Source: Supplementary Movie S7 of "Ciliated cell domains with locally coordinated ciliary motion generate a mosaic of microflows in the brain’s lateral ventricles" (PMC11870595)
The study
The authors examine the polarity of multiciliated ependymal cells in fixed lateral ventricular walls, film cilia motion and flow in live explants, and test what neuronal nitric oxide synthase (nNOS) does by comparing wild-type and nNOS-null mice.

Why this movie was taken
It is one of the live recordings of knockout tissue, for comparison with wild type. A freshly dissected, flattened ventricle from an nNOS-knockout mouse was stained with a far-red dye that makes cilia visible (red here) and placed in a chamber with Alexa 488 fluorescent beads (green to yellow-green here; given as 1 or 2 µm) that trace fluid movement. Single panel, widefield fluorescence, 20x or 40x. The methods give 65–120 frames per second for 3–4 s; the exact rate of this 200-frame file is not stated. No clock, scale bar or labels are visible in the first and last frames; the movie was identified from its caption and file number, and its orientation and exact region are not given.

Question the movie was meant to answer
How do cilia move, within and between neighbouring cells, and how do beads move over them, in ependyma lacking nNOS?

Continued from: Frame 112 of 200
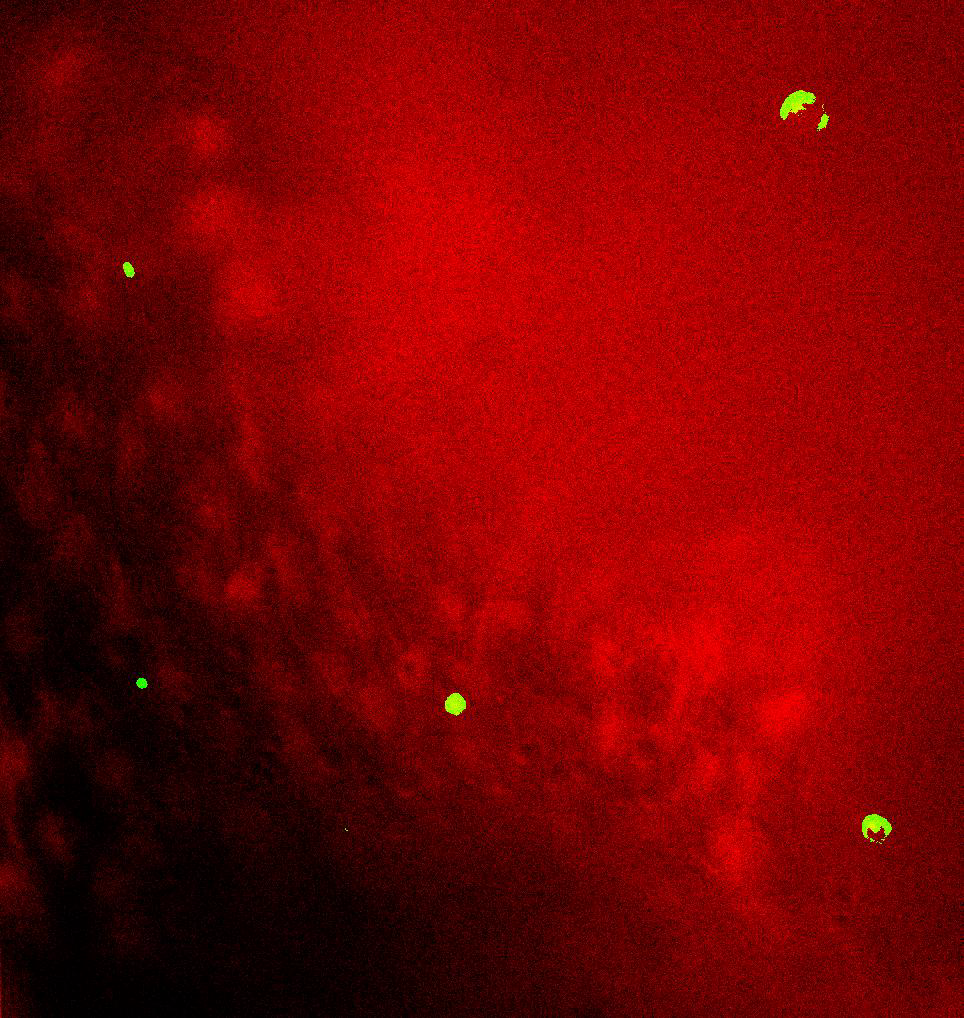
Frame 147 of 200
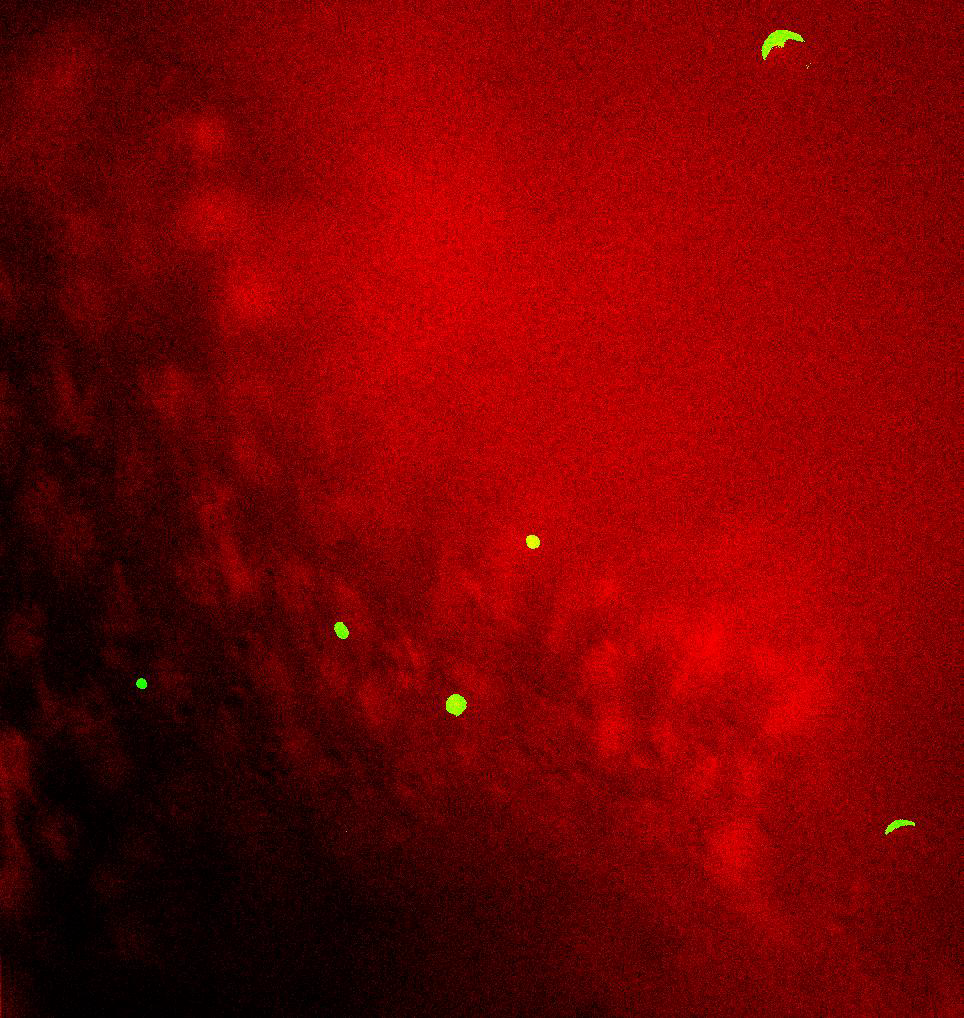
Ependymal cilia without nNOS are still beating, and neighbouring cells drive a common, pulsed current. The bead that entered earlier can be followed almost without a break through frame 147, travelling along the slant of the tufts. It surges near frames 121, 128, 135 and 142, with pauses or slight backslides between, so over this longer path the pulses come every seven frames or so, close to the tufts' beat of nearly eight. It fades and refocuses repeatedly, probably because the strokes also move it up and down.

A second suspended bead comes into view around frame 135 on a nearly parallel path, both averaging about 12–14 pixels per frame at 140–147, so a shared effective-stroke direction now rests on two tracers. The first bead nearly stalls and sidesteps at 143–144, while nearby tufts are compact, then speeds up as they lengthen into streaks. The second moves fastest at 142–144 and slows by 147. Their opposed timing suggests that cells share direction but not phase.

The bead over the glow still moves the opposite way, at about two pixels per frame, consistent with slower return flow. Local directional transport therefore persists here, but whether it is weaker than normal needs wild-type tissue.

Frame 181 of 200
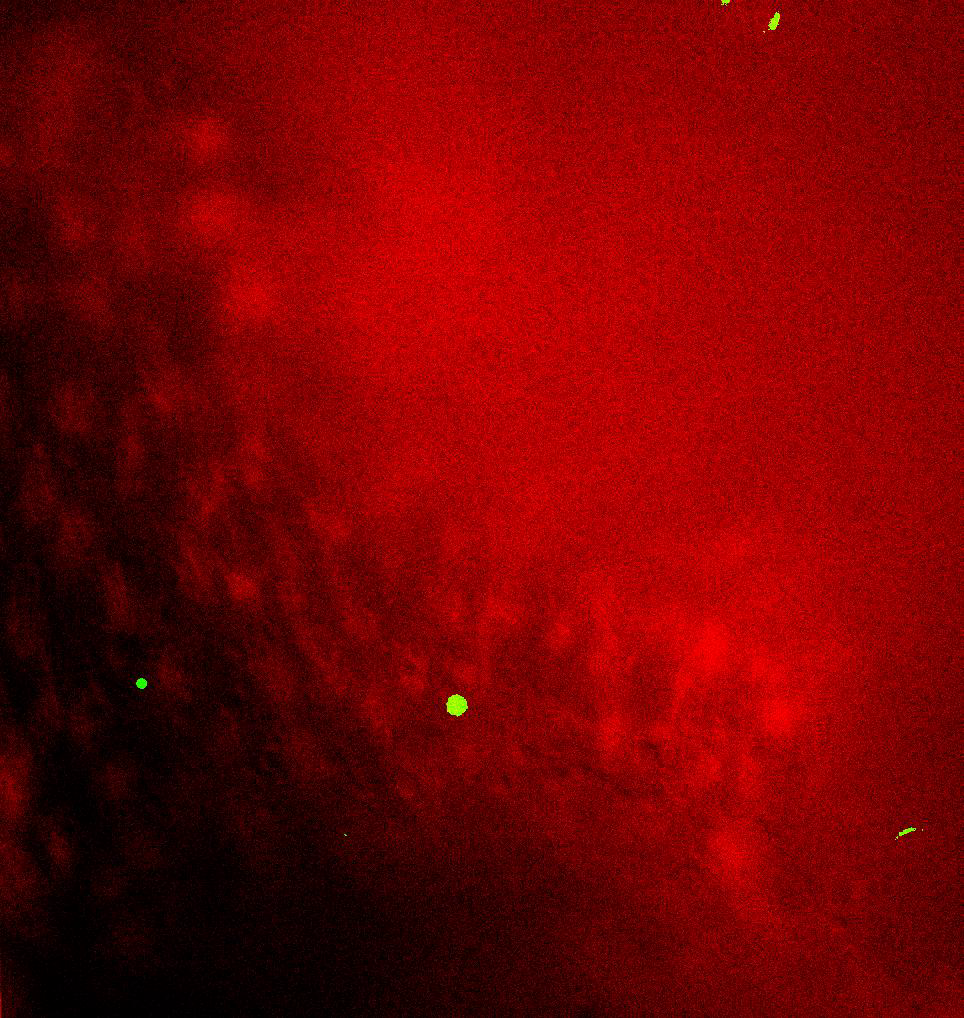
Ependymal cells lacking nNOS keep the same beat to this late stage, with no visible slowing, fading or turn of the beat axis. Tufts beside the small stuck bead look much alike at frames 173 and 181. Between them, faint streaks at 174 gather into compact patches by 176, stretch into clearer slanted streaks at 178–179, then shorten again. Two unequal streak phases in one eight-frame cycle fit effective and recovery strokes that both lay cilia flat, though which is which is unclear. Tufts farther along, past the larger stuck bead, also lengthen around 178–180, so these groups are nearly in phase for now.

The near-wall current carried both fast beads onward until they faded. The one farther from the stuck beads kept its course and was lost by about frame 156. The other pulsed on to the margin of the tufts, stalled near 154, then turned toward the tuft-poor side and faded by 160, so the directed push probably weakens or turns where the tufts end. The bead over the glow still drifts at about one and a half pixels per frame and is leaving the field. The bead beyond the tufts barely shifts, consistent with weak flow there.

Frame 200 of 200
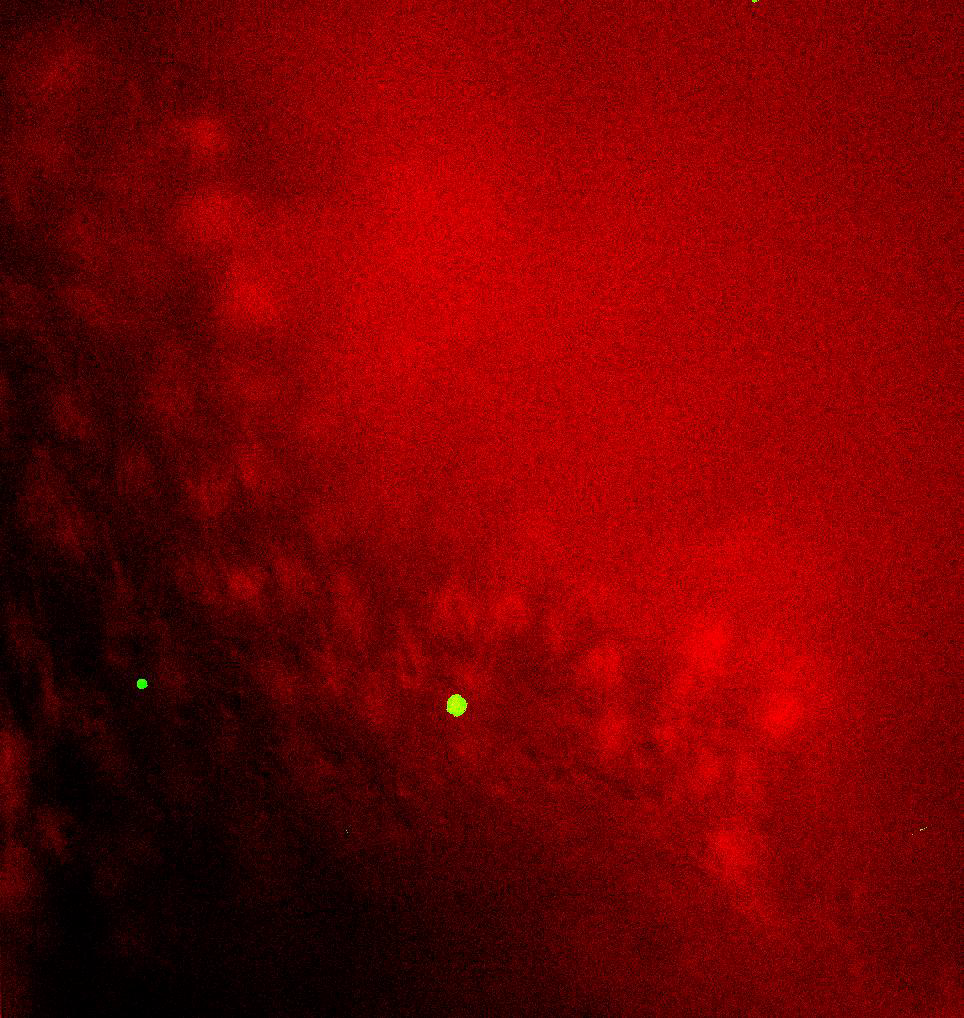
Ependymal cilia without nNOS end the recording still beating in about eight frames: tufts beside the small stuck bead look much alike at frames 192 and 200. In this cycle they lengthen into paired slanted streaks at 194–196, mostly gather by 197, show a longer streak at 198, then shorten within a frame. The 198 streak lies beside the earlier pair rather than over it, so cilia may sweep back along a different arc in recovery than in the effective stroke, although it could belong to a neighbouring cell.

Fluid well away from the tufts remains slow. The bead at the edge of the glow drifts out of the field at 1–2 pixels per frame, while one past the far end of the ciliated band moves another way at about one, fading, probably out of focus.

nNOS is therefore not required here for sustained beating, locally shared beat axes or directional near-wall transport. Subtler effects on frequency, alignment or flow strength need wild-type comparison.

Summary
Multiciliated ependymal cells convert ATP-powered dynein sliding into asymmetric strokes, which move fluid when neighbouring basal bodies share an orientation. Without nNOS, this wall beats throughout the recording, roughly 1.7–3.1 s at the stated rates, with steady amplitude. Tufts alternate between compact patches and slanted streaks, and streaks at frames 3 and 7 belong to opposite halves of one cycle. Most tufts take about eight frames per beat. Those beside the small stuck bead take 7.6–7.8 and the edge cilia about 8.8, completing about 22 cycles. At 65–120 frames per second this is roughly 7–16 Hz, a range that includes the 11 Hz of mouse slices at room temperature (PMC2791093).

Neighbouring tufts keep a similar slant, although a far tuft tilts oppositely at frame 9. A small bead runs past the bright tuft by frame 7, then rocks back and forth every nine frames or so while drifting away. Another crosses the ciliated band in pulses from frame 103 to about 160, and a third runs nearly parallel to it at 135–155. Two beads over the glow drift slowly, roughly opposite, probably in return flow. Two beads stay stuck.

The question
The movie answers partly. nNOS-null cilia beat rhythmically, and neighbours share a local beat axis (frames 7, 32–40, 178–179) with variable phase between cells. Beads near the tufts move fast, in pulses and broadly along the tuft slant (103–155), while those farther away move slowly in other directions. nNOS is therefore not essential here for motility, local alignment of beat axes or directional near-wall transport.

The movie cannot show whether frequency, alignment or flow is reduced. In nNOS-null trachea, nitric oxide donors raise beat frequency and flow (PMC8008965), so a partial defect could be hidden here. Testing that needs wild-type tissue, known frame rate, scale and region, and more tracers; only two fast beads trace the current along the tuft slant.

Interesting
1. Cells keep their own tempo. Edge cilia take about 13% longer per beat than tufts beside the small stuck bead, and neither changes clearly during the recording. Cilium length, number, load or cell signalling could set the difference. Confidence is moderate to high for the difference, low for its cause; maps of frequency in wild-type tissue would show whether such spread is normal.

2. Phase is shared only over short distances. It is lost within about the width of a tuft, and two nearby stretches of the edge move gradually from in step to about half a cycle apart over the whole recording. A frequency difference of about two per cent would suffice, so hydrodynamic coupling may be too weak to lock them; a changing stroke or focus could also contribute. Confidence is moderate; longer recordings and added viscosity would test it.

3. Near-wall fluid pulses at about the beat period. The bead followed longest surges with a dominant period of 7.6 frames, despite an early five-frame interval, and the rocking bead has a period of about nine. The third pulses nearer six, but over only twenty frames. Beads are therefore probably pushed stroke by stroke. Confidence is moderate, from three beads; tracking many beads at known heights against local ciliary phase would test it.

